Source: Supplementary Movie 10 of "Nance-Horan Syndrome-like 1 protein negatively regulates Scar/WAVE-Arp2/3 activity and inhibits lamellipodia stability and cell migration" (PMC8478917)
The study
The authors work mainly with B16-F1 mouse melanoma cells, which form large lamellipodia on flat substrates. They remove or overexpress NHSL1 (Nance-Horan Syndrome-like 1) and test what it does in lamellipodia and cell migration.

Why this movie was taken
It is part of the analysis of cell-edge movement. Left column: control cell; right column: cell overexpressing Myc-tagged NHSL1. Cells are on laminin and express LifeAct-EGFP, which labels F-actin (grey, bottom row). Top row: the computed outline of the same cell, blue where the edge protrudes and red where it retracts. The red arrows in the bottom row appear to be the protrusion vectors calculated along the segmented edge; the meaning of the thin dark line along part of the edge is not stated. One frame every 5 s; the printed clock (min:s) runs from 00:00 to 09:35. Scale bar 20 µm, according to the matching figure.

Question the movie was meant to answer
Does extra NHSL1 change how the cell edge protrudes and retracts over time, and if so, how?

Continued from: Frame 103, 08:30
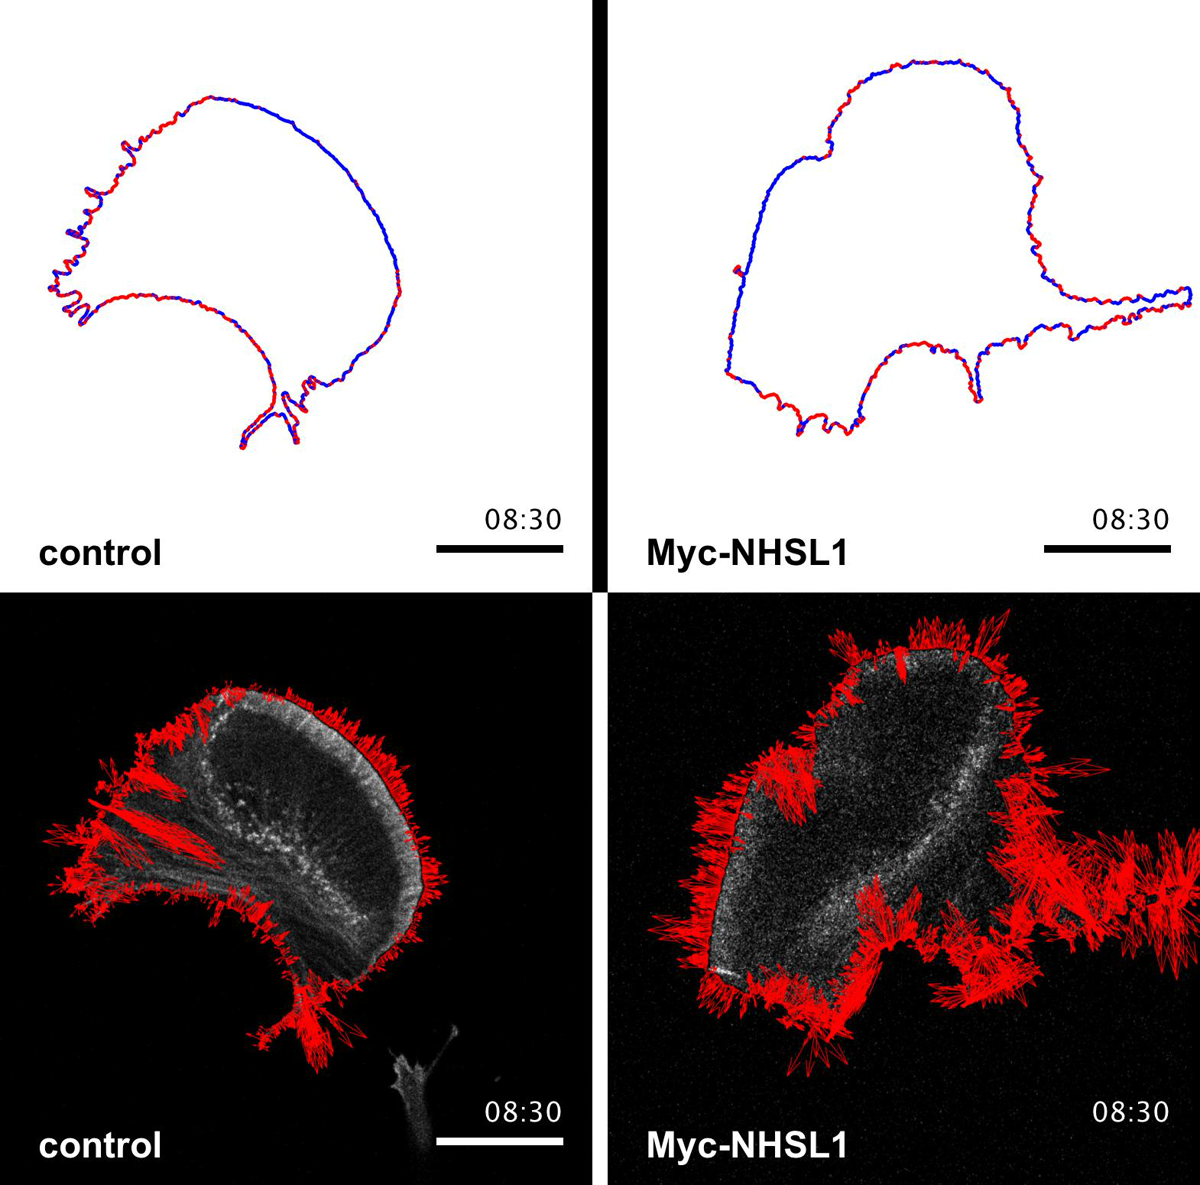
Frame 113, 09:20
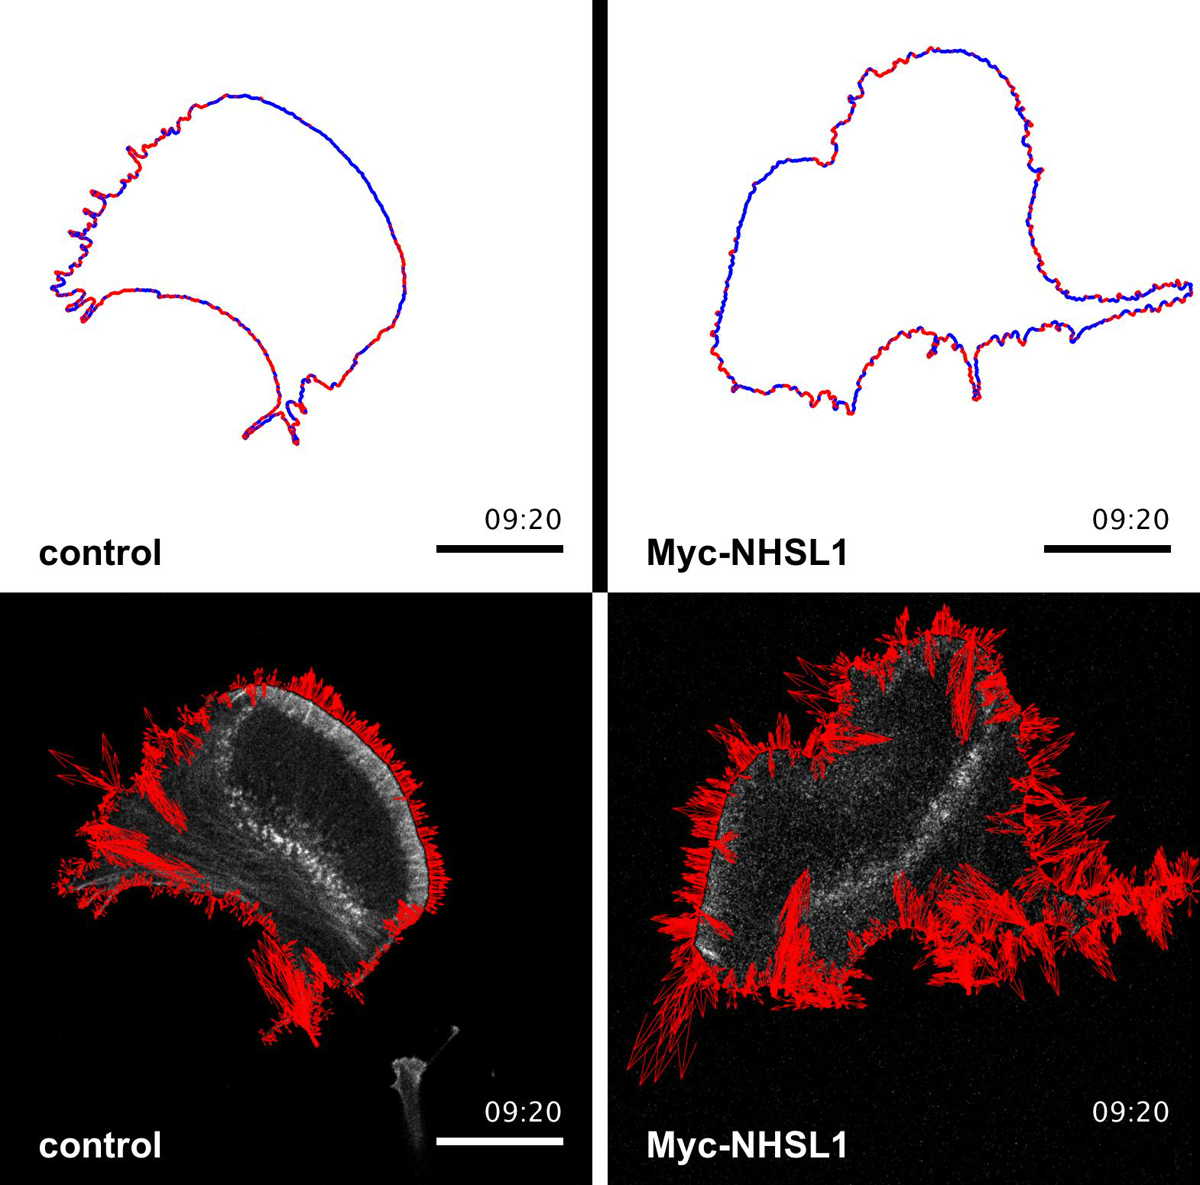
The Myc-NHSL1 cell deepens the split in its front because both lobes keep advancing while the notch between them does not. The lower lobe gains about 2.2–2.7 µm and the top about 1.7 µm, while the notch base slips back about 1 µm, so the notch is now about 6 µm deep. The upper lobe's flank beside it scores largely as retracting and has also lost its dense F-actin band, so the weak stretch now includes more than the notch, probably through locally reduced actin assembly. Extra NHSL1 thus coincides here with fast, coherent pushing on one lobe beside a stalled region.

Its lower end draws in another 3 µm or so and its rear arc 1–2 µm, while the thin spike stays almost fixed. The F-actin streak travels with the lower front corner, so it is probably an edge bundle and not one fixed to laminin.

The control keeps a smooth, almost continuously protruding crest and forward flank, gaining about 1.3–1.6 µm as its shoulder and rear follow by about 1 µm. Its main tether is still attached, but its tip slides in by about another 1 µm.

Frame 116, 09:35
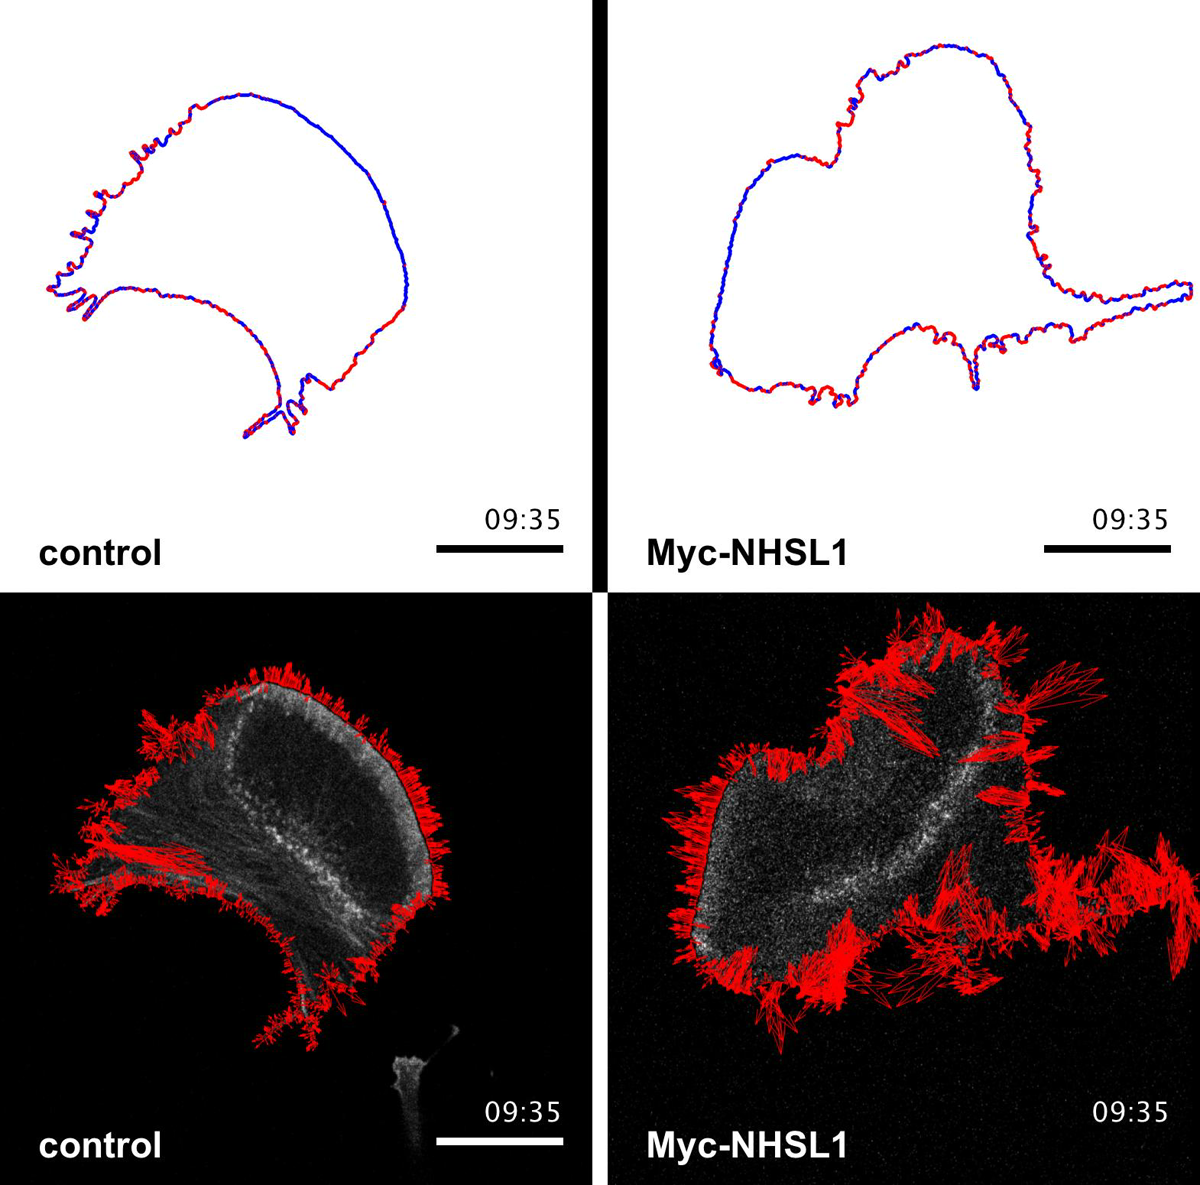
Both cells continue as before, and these 15 s add little movement. The control crest and forward flank gain about 0.3–0.6 µm and the lower lobe of the Myc-NHSL1 front up to about 0.7 µm, its top at most 0.3 µm, while the base of the notch between them stays put. The stall there has lasted at least two minutes and its edge still lacks a dense F-actin band, so the local deficit in net actin-driven push is not a passing fluctuation. The control's forward flank, partly retracting at 09:20, again scores as protruding, joining its crest in one unbroken stretch.

The overexpressor's row of actin puncta curves continuously behind both lobes. Its front has split at the edge, while the deeper actin zone remains shared. The bright F-actin streak stays at the lower front corner. The tail still reaches the field's border, and the control's main tether stays attached, though shorter than at the start.

By the end, this pair shows no slowing with extra NHSL1. The clearest difference is a stalled stretch in the middle of an otherwise advancing front, whereas the control's front has retreated from one end only. That is compatible with NHSL1 destabilising protrusion locally, but one noisy cell cannot establish it.

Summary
Both melanoma cells crawl by coupling a protruding lamellipodium to a retracting rear, and both turn by about 50–60° because one end of the front withdraws while the rest advances. An F-actin band marks the advancing edges, probably because branched-actin assembly outruns retrograde flow there; adhesions and contraction (neither labelled) shape the rear. The control front gains about 15 µm by 09:35, at a steady 2 µm/min. It frees one tether in the first 40 s or so, creeping and then quickening. From about 02:00 the F-actin band and then the edge withdraw from one shoulder, so protrusion narrows to a smooth crest and forward flank. The other tether's tip slides in by about 7 µm, mostly after 06:00. A second cell in this field withdraws over the movie without touching the tracked cell.

The Myc-NHSL1 cell's fastest front gains about 20 µm, at 1.6–2 µm/min early and 2.5–3 µm/min after 05:00. Its lower end flattens from about 03:40 and then draws in. A rear corner held since the start lets go between 04:05 and 04:20, and the rear edge re-forms as an arc beside a new corner that stays nearly fixed. At 07:25 part of the front lags; this deepens to a notch about 6 µm deep between two advancing lobes. Its tail is cut off by the field's border, so its release cannot be judged.

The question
Partly. The Myc-NHSL1 cell still protrudes and shows no slowing; it matches the control until about 05:00 and then modestly outpaces it. The clearer difference is uniformity. The control's crest and forward flank stay smooth and nearly always protruding, although its shoulder retracts. The overexpressor's advancing front is scored as retracting more often (about a quarter of its traced length against a tenth), then develops a stall lasting at least two minutes (07:25–09:35). This is compatible with extra NHSL1 making protrusion less stable locally. However, its brief interruptions behave like tracing noise from a noisy image, and the control cell in the sister movie (Supplementary Movie 9) is scored as retracting about as often, so that measure does not separate the conditions here. Elsewhere, extra Nhsl1b in zebrafish mesoderm lengthened protrusion lifetime yet reduced migration speed and persistence (PMC11871229), so the direction cannot be assumed. With one cell per condition, the movie cannot establish an NHSL1 effect.

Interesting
1. In both cells a row of actin puncta separates the front sheet from the rear. In the control, puncta line the shoulder from about 02:30 as its edge band disappears. They may mark a boundary between protrusive and contractile actin. The pattern is clear, its meaning a guess. Imaging paxillin, clathrin and myosin-II with LifeAct would identify the puncta.

2. The Myc-NHSL1 notch loses its dense F-actin band as it stalls, as the control's retracting shoulder does, yet it lies between two advancing lobes. Locally weaker WAVE–Arp2/3 activity or faster retrograde flow could cause this. The stall is certain, a link to NHSL1 weak. Imaging WAVE and tagged NHSL1 with actin speckles, in many cells at matched LifeAct levels, would test it.

3. Both cells form smooth concave rear arcs between persistent points, with F-actin bundles parallel to the arc in the control. When the Myc-NHSL1 cell loses one such point, the edge it held moves forward within seconds. This suggests contractile line tension between adhesions. I am moderately confident. Laser-cutting an arc, or inhibiting myosin-II while imaging paxillin, should flatten or relax it.

